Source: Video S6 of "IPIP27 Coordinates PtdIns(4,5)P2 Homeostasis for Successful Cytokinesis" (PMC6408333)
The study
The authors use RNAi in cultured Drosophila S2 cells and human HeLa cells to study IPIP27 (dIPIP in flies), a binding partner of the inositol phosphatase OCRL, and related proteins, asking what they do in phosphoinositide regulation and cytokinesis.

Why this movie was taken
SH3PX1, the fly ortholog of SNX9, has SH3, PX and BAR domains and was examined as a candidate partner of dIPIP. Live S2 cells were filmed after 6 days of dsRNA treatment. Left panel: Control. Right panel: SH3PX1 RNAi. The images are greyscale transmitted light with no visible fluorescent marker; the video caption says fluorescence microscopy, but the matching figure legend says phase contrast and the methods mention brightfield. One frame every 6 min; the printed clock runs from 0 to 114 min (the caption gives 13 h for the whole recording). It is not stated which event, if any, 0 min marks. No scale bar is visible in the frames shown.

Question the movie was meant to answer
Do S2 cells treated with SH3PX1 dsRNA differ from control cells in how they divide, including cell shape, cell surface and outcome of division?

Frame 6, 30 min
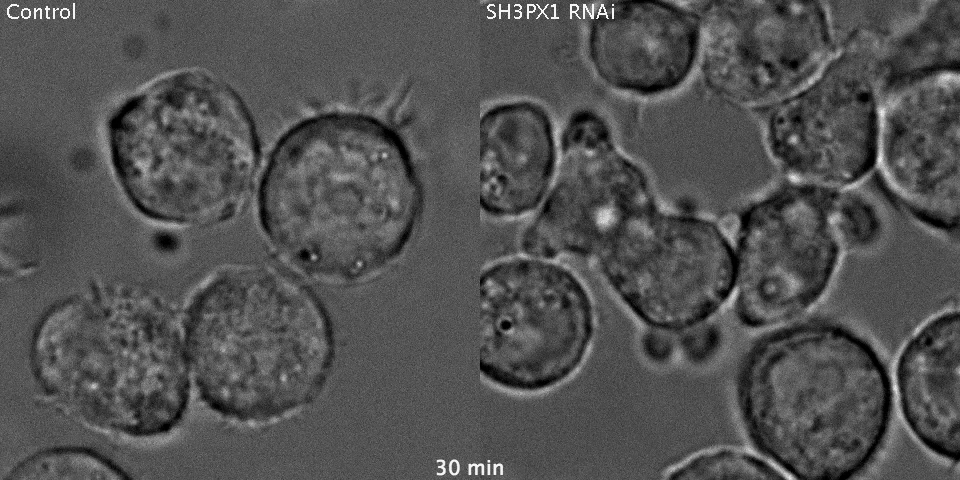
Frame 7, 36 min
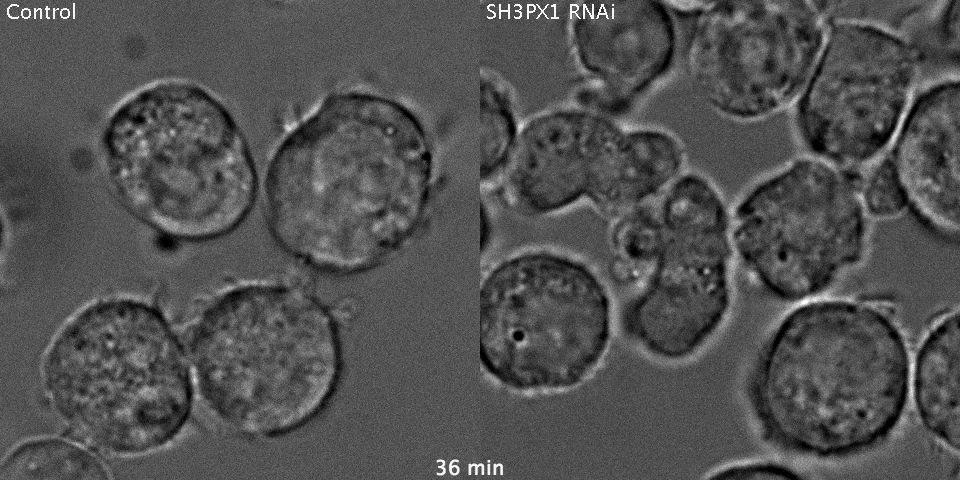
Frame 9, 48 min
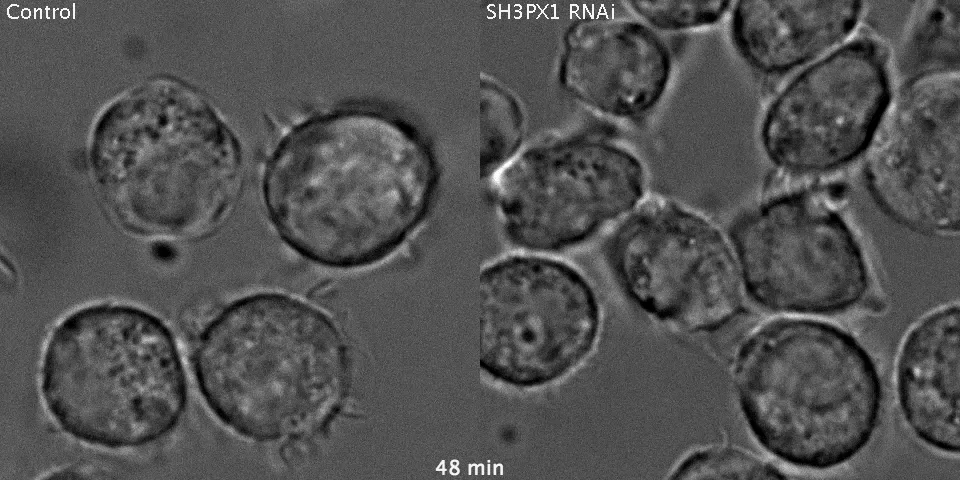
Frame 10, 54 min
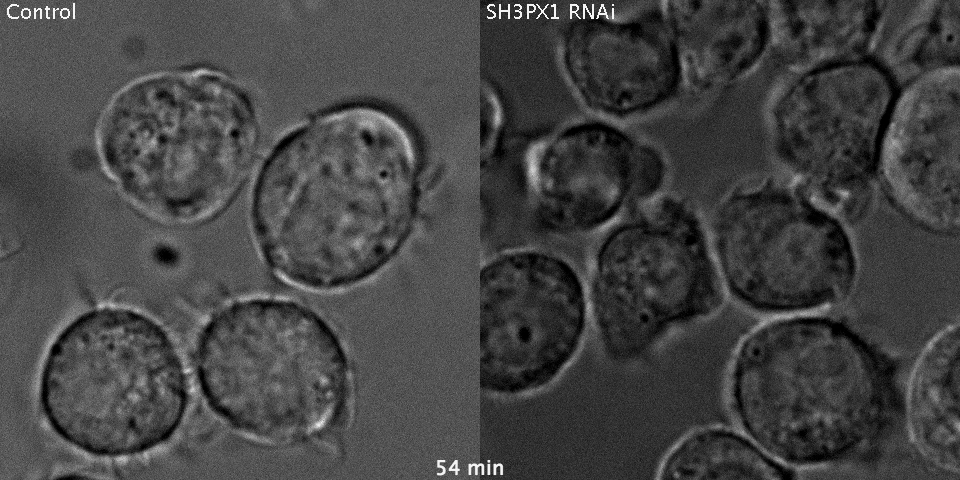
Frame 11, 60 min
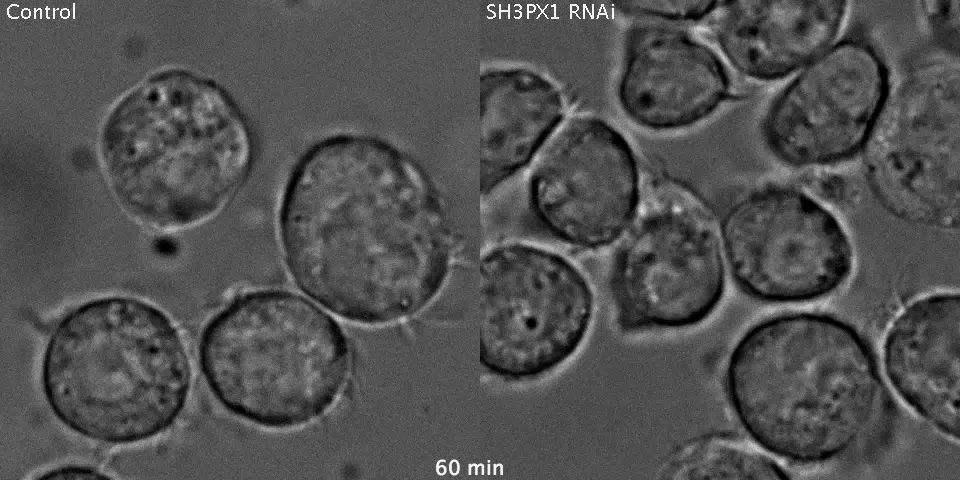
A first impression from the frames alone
A rounded body about a quarter of the mother's diameter stays at the old division site, perhaps descended from the furrow-side bleb. Seen: a round bleb lies beside the division site at 24-30 min, becomes a wedge at 36 min, and small dark or granular material occupies the same place at 42-66 min. A sharply bounded, vesicle-containing body sits between the sisters from 72 to 114 min, with a second body beside it at 108 min. It keeps its place while both daughters change shape. Inference: a bleb may have been pinched off as a small cytoplast, or remained tethered to the bridge. It looks much larger than a normal midbody. Identity across 6 min gaps is not proven.

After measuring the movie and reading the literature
Small round body appears between two blebbing daughters
In one of two filmed divisions of fly cells treated to remove SH3PX1, a round body about a quarter of the mother's width was seen between the daughters about 50 minutes after division began, but the movie does not show that it came from a bleb, and a later published still shows no such body there.

The claim that a furrow bleb became a lasting body fails its main test: the object cannot be followed from one to the other. Tests of detachment, nuclear content and SH3PX1 dependence cannot be run on one unlabelled plane. What remains is a real round body in 1 of 2 RNAi divisions and 0 of 2 control divisions, one of which is followed for only one or two frames.

The body is seen from 72 min in the pocket between the daughters, with a dark rim, halo and internal texture. It is sharp at 72, 90, 96, 102 and 108 min and blurred or unresolved at 78, 84 and 114. It measures 35-42 px, 21-28% of the mother, about 2 um by the figure bar (estimate). In the sharp frames its ring contrast beats at least 99% of random placements; at 66, 78, 84 and 114 min it does not, and control gaps (up to 1.94) and the pair 2 region (1.80) can score as high. So recognition rests on sight.

The early bleb is also real. It grows at 24-30 min and at 36 min is a wedge outlined on all sides and pressed against a neighbour. Its area resembles that of the later body, which is only suggestive.

Between them, at 42 min a faint flap remains; at 48 min the wedge's place is mostly open background with a small dark spot; at 54-60 min there is granular material smaller than the body; then a sharp body appears, displaced to the left. A fragment moving out of focus fits, but so do debris, a neighbour's lobe or a new protrusion. It also wanders by about 40 px, and a second vesicle is beside it at 108 min. Elsewhere blebs vanish within 6 min.

There is no repeat in five other movies, none of which is SH3PX1 RNAi. In dIPIP RNAi films, equatorial lobes stay, apparently attached, to the end (mmc2), or are resorbed in a cell that fails division (mmc4). The HeLa films show none, nor does mmc3. The last still of Fig 7E, apparently 12 min after the movie ends, shows no such body.

The source paper marks the bleb and wedge as blebs and, in the passages read, says nothing of a later body. Shed membrane tubules from the S2 midbody ring are known but look different; released human midbody remnants are smaller.

My reading: residual bleb material, detached or tethered, about 45%; true pinching-off 15%. Membrane, cytosol and DNA labels with z-stacks every 30 s over many divisions would decide.

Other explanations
1. Unrelated debris, a cell fragment or a lobe of an overlapping neighbour entering the plane (about 33%). For: crowded field; floating specks; sharp appearance at 72 min with displacement; a refractile cell pushes in at 90-114 min; a second vesicle at 108 min; no body in the late Fig 7E still. Against: some material is at the site from 48-60 min.
2. A ruffle, lamella or new bleb of a spreading daughter seen end-on (about 17%). For: daughters spread thin lamellae at 66-102 min; pair 2 forms a transient lobe at frame 10. Against: closed rim and halo at frames 13, 16-19.
3. Swollen midbody remnant (about 5%). For: position. Against: about 2 um, whereas released human remnants are 200-600 nm (PMC7994562); no tubulin or septin label, and no fly size was measured here.
4. Image artefact: rejected; seen in several frames at different focus. Frames 10 and 20 are globally darker (mean 53 against about 77), which does not create the body.

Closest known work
Nearest: PMC6408333 (source, opened): equatorial blebbing after dIPIP, OCRL or SH3PX1 loss, including this very bleb. Left as new: only the later round body, in one division, of unproven origin. PMC7575755 (opened, passages): S2 work in which anillin-septin membrane tubules are shed from the nascent midbody ring and furrows bleb excessively after anillin/septin disruption; same cell type and site, but tubules and puncta, not a 2 um body. PMC7994562 (opened, passages): released midbody remnants of 200-600 nm; smaller, human cells. PMC4728355 (Sh3px1 and cell morphology) and PMC3758542 (Syndapin in fly cytokinesis): abstracts only; no such body mentioned there. Eight searches found no paper on bleb-derived fragments at the fly division site; this is not proof of absence.

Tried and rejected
Frame-to-frame registration failed as a drift correction (inconsistent peaks, error about 0.4), so positions are raw. The ring detector is not specific enough for unaided tracking: control gap up to 1.94, pair 2 region up to 1.80. Contour areas at frames 14 and 20 (49, 52 px) probably include halo or neighbours and were not used for size; the frame 9 value is an upper bound. Area similarity of bleb and body is weak evidence, since contours depend on hand-placed centres. Local texture at the wedge site did not discriminate. Midbody and image artefact were considered and set aside.

